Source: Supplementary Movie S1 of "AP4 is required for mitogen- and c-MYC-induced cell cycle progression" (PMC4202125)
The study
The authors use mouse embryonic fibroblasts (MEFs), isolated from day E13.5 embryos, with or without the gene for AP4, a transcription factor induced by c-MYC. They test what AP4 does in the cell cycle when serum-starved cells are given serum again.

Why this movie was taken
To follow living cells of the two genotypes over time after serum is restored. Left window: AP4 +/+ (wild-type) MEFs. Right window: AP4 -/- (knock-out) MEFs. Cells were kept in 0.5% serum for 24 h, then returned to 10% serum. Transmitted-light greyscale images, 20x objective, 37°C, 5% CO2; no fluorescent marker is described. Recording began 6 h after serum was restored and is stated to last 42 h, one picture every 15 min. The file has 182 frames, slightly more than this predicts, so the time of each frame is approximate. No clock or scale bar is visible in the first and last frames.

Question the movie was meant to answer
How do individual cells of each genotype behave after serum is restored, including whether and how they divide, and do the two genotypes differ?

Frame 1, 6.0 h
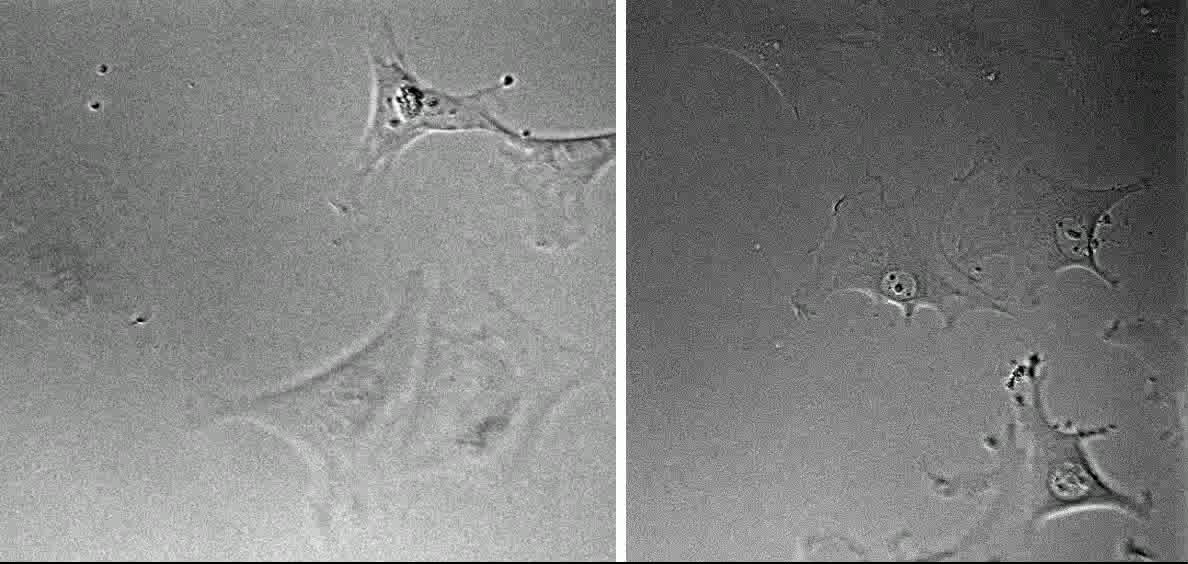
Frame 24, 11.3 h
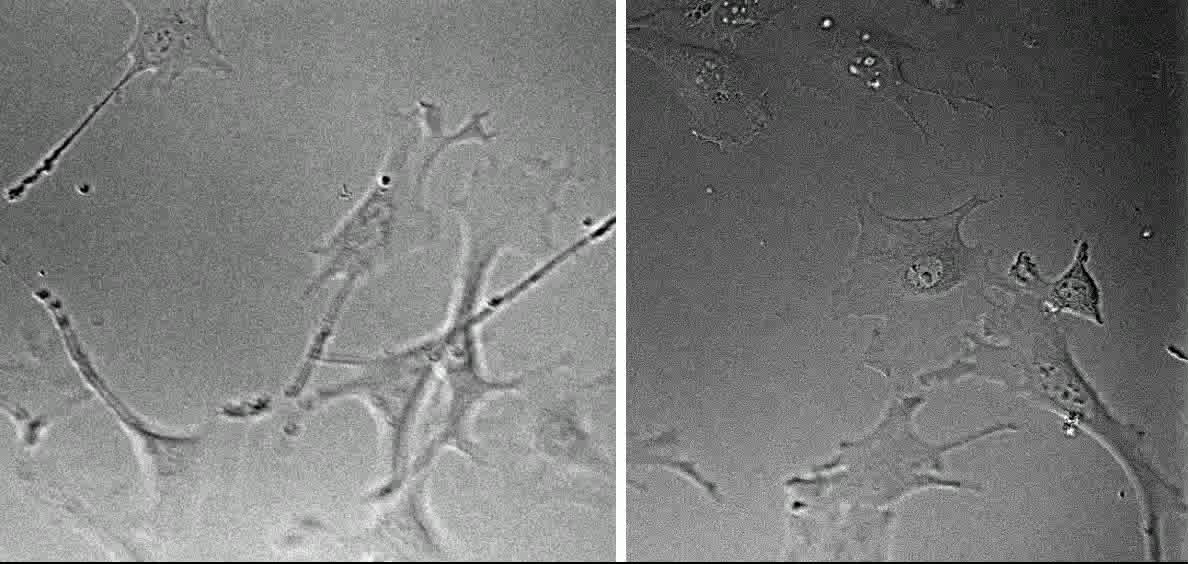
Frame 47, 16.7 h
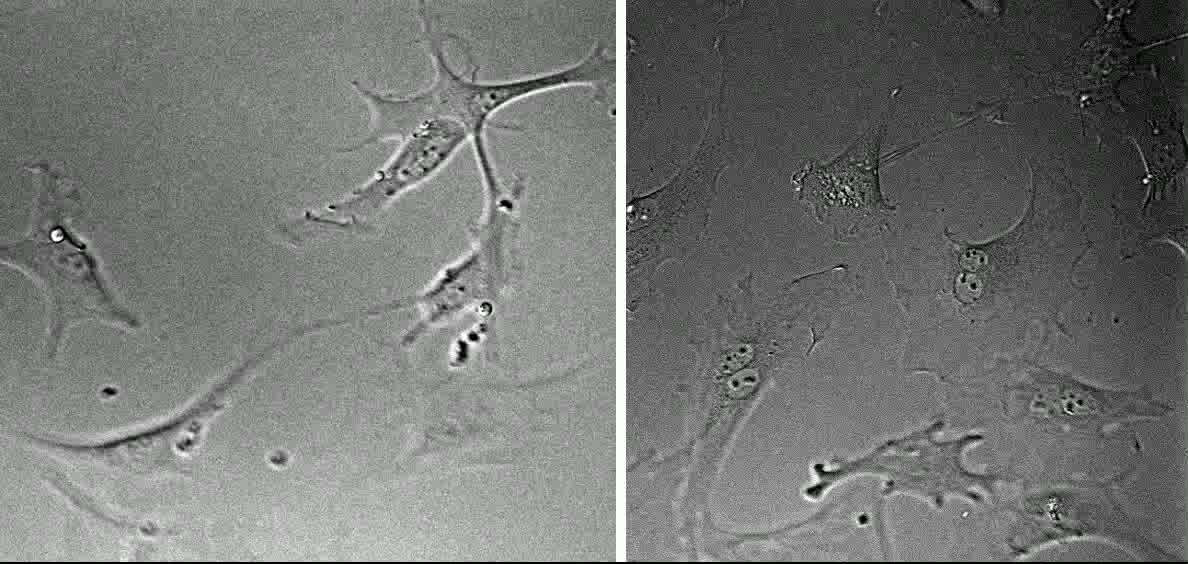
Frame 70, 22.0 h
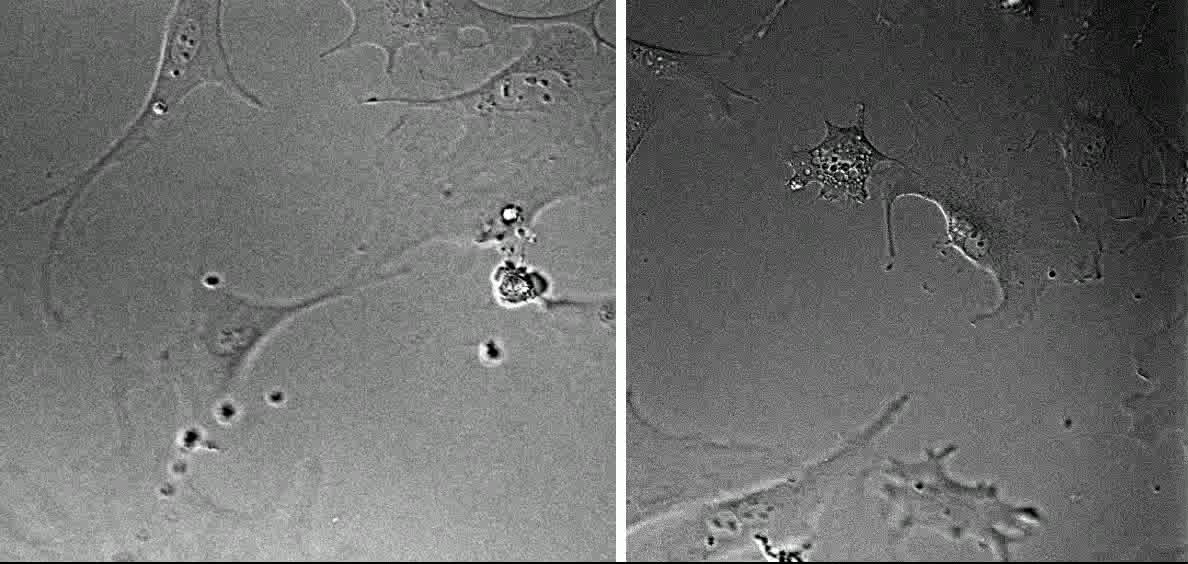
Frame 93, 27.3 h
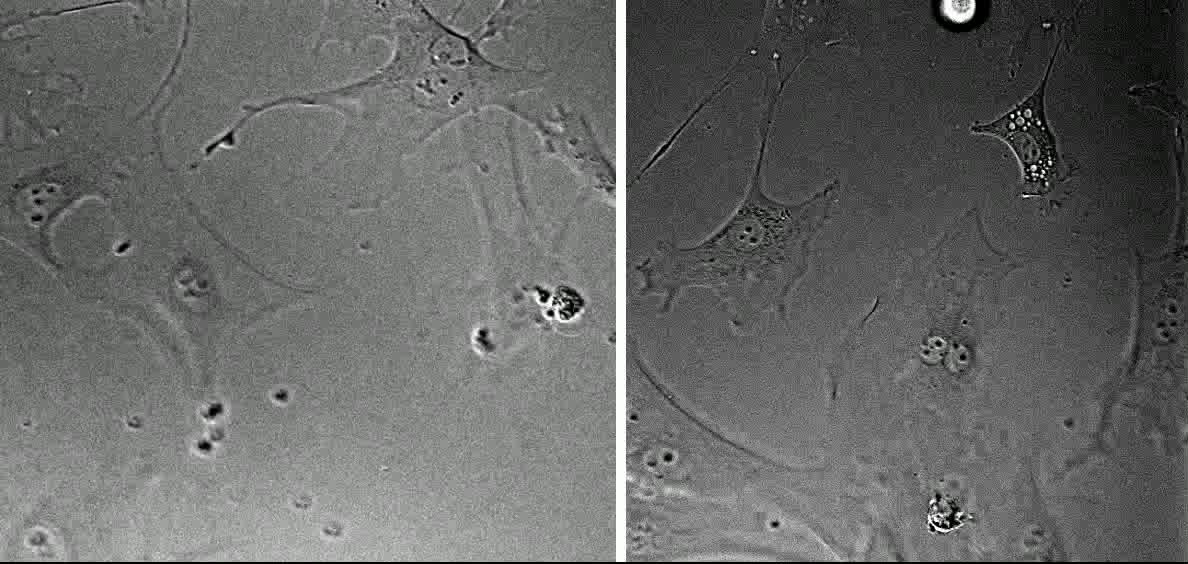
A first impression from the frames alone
A knock-out mitosis may have made one binucleate cell and one crawling fragment without a nucleus, which lived about 15 h and then collapsed. Seen: a knock-out cell with one nucleus at 6.0 h rounds, blebs and splits by 6.7-7.4 h. One product stays near the same place to 22.0 h as a contrasty, ragged cell that pushes out blunt knobs, and no nucleus or nucleoli can be made out in any sampled frame, although neighbours show theirs. It collapses to a bright remnant by about 22.7 h. The other product returns from the field edge and shows two nuclei by 12.7 h. Known: enucleated cytoplasts can ruffle and survive for many hours before dying. Inference: both chromosome sets may have gone to one side because the furrow or a large bleb cut off cytoplasm away from the spindle midzone. If so, the one knock-out split that looked successful would also be a failed division, of a different kind: a misplaced cut rather than no cut. This would change the conclusion that the cytoplasm can still divide normally without AP4.

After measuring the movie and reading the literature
A division yielding two nuclei and none
In one of two mouse-cell divisions examined without AP4, one product apparently kept both nuclei while the other, with no visible nucleus, stayed spread and active for about 15 hours and then collapsed.

What could not be tested comes first: there is no DNA marker, no second movie and no scorable wild-type rate. This is one event, 1 of 2 knock-out divisions examined.

A knock-out cell with one nucleus at frame 1 is round at frame 2, covered in blebs at frame 3 and two respreading bodies by frame 4. They stay joined by a bridge for a few frames, then part.

The right-hand product does not leave and return, as the first reader thought. It hugs the right edge, with a debris clump on its concave margin until about frame 26. Nucleoli appear around frames 16-20 and two nuclear outlines are clear from about 29-34. Overlapping neighbours at frames 10-16 prevent certainty.

The left-hand product stays by the lower edge, pushing out and withdrawing blunt knobs. From about frame 46 its outline is in view, and at frames 54-64 it is isolated. By eye no nucleus is seen. Median dark-spot strength is 5.8, against 24.0 in the partner's nuclei and 3.6 in its cytoplasm. Not every measure agrees: spot counts overlap, texture at frames 60-66 is in the nuclear range because of granules, and a non-specific classifier called the body nuclear, as it did one of five blank regions. The visual evidence therefore decides. At frame 72 the body appears to collapse into a remnant with retraction fibres, about 15 hours after the split.

The best reading, about 70%, is that both chromosome sets went to one side and the other became an adherent cytoplast. The main weakness is early contact with the lower edge, where a nucleus could have gone out of view; that would not explain the partner's two nuclei. Misplaced furrow, separated bleb, displaced spindle and a nucleus withdrawn through the bridge are all untested, as is any dependence on AP4.

The paper reports binucleate knock-out cells after failed cytokinesis; its Figure 4D uses a different cell from this movie, which failed without shedding a fragment. The supplement adds nothing. The nearest other opened paper, PMC5438690, describes binucleation without an anucleate partner in the passages read. Ten searches found no match in AP4-deficient cells or fibroblasts. What is new is a single described event. It cautions against using this one division as an example of normal cytokinesis without AP4. Imaging with H2B and membrane markers every 1-2 min would settle it.

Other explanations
1. The nucleus left through the lower edge: the left product reached that edge in frames 9-10, and a tail or overlapping lamella did until about frame 44, so the ragged body could be torn from a nucleated cell below. Against: it leaves the partner's second nucleus unexplained; a lamella was already at the lower edge in frames 1-3; at frame 11 nearly all the left product is in view without a visible nucleus. About 15%.
2. The partner gained a nucleus by fusion, or was another, already binucleate cell. Against: debris clump and concave margin are continuous; the nearest mononucleate neighbour is a separate cell above it in frames 7-12. For: other processes overlap it at frames 10-16 and its body is partly hidden. About 8%. The ragged body's lack of a visible nucleus would stand.
3. A nucleus is present but not visible (focus, compression, dispersed chromatin, micronucleus). For: overlapping spot counts and the classifier scores. Against: sharp protrusions and granules, plain nuclei nearby, cytoplasm-like spot strength in frames 36-58. About 7%.
4. Splice or repeated frame: frame differences are even and none is near zero. Very unlikely.

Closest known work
Nearest opened: PMC4202125 (source; passages and Figure 4): same movie, binucleate cells by failed cytokinesis. New here: one division that did split, into a binucleate product and one with no visible nucleus that lived about 15 h.
PMC5438690 (opened, passages): dividing spheroid cells oscillate, fail cytokinesis and become binucleate; no anucleate partner in the passages returned.
PMC4910772 (opened by search terms): carbon nanotubes block cytokinesis and give binucleate cells; no anucleate product in the passage returned.
PMC7500557 (opened by search terms): artificially enucleated fibroblasts remain spread with stress fibres; not made by mitosis.
PMC4552846 (abstract only): anucleate fragments cut from Dictyostelium, and of leukocytes, bleb.
PMC2527559, PMC4300151, PMC3325936 (abstracts only): cytokinesis or binucleation mechanisms, not this outcome.
From memory, not verified: unstable cortex and misplaced furrows can give one binucleate and one anucleate product; this is the ground for 'known kind'.

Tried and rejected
Patch classifier: called the ragged body nuclear in every frame from 36 on, against my reading, but also fired on 1 of 5 blank regions and was trained with few textured-cytoplasm negatives; no weight given either way. Spot count: nuclei mean 5.2, cytoplasm 1.2, ragged 2.4-3.2, overlapping ranges; spot strength was then tried after seeing this, so it is not an independent preset test. Automatic outline: the mask leaked, so no area is given. A script crashed and a first classifier run returned nothing. The claim that the partner left the field and returned was rejected.

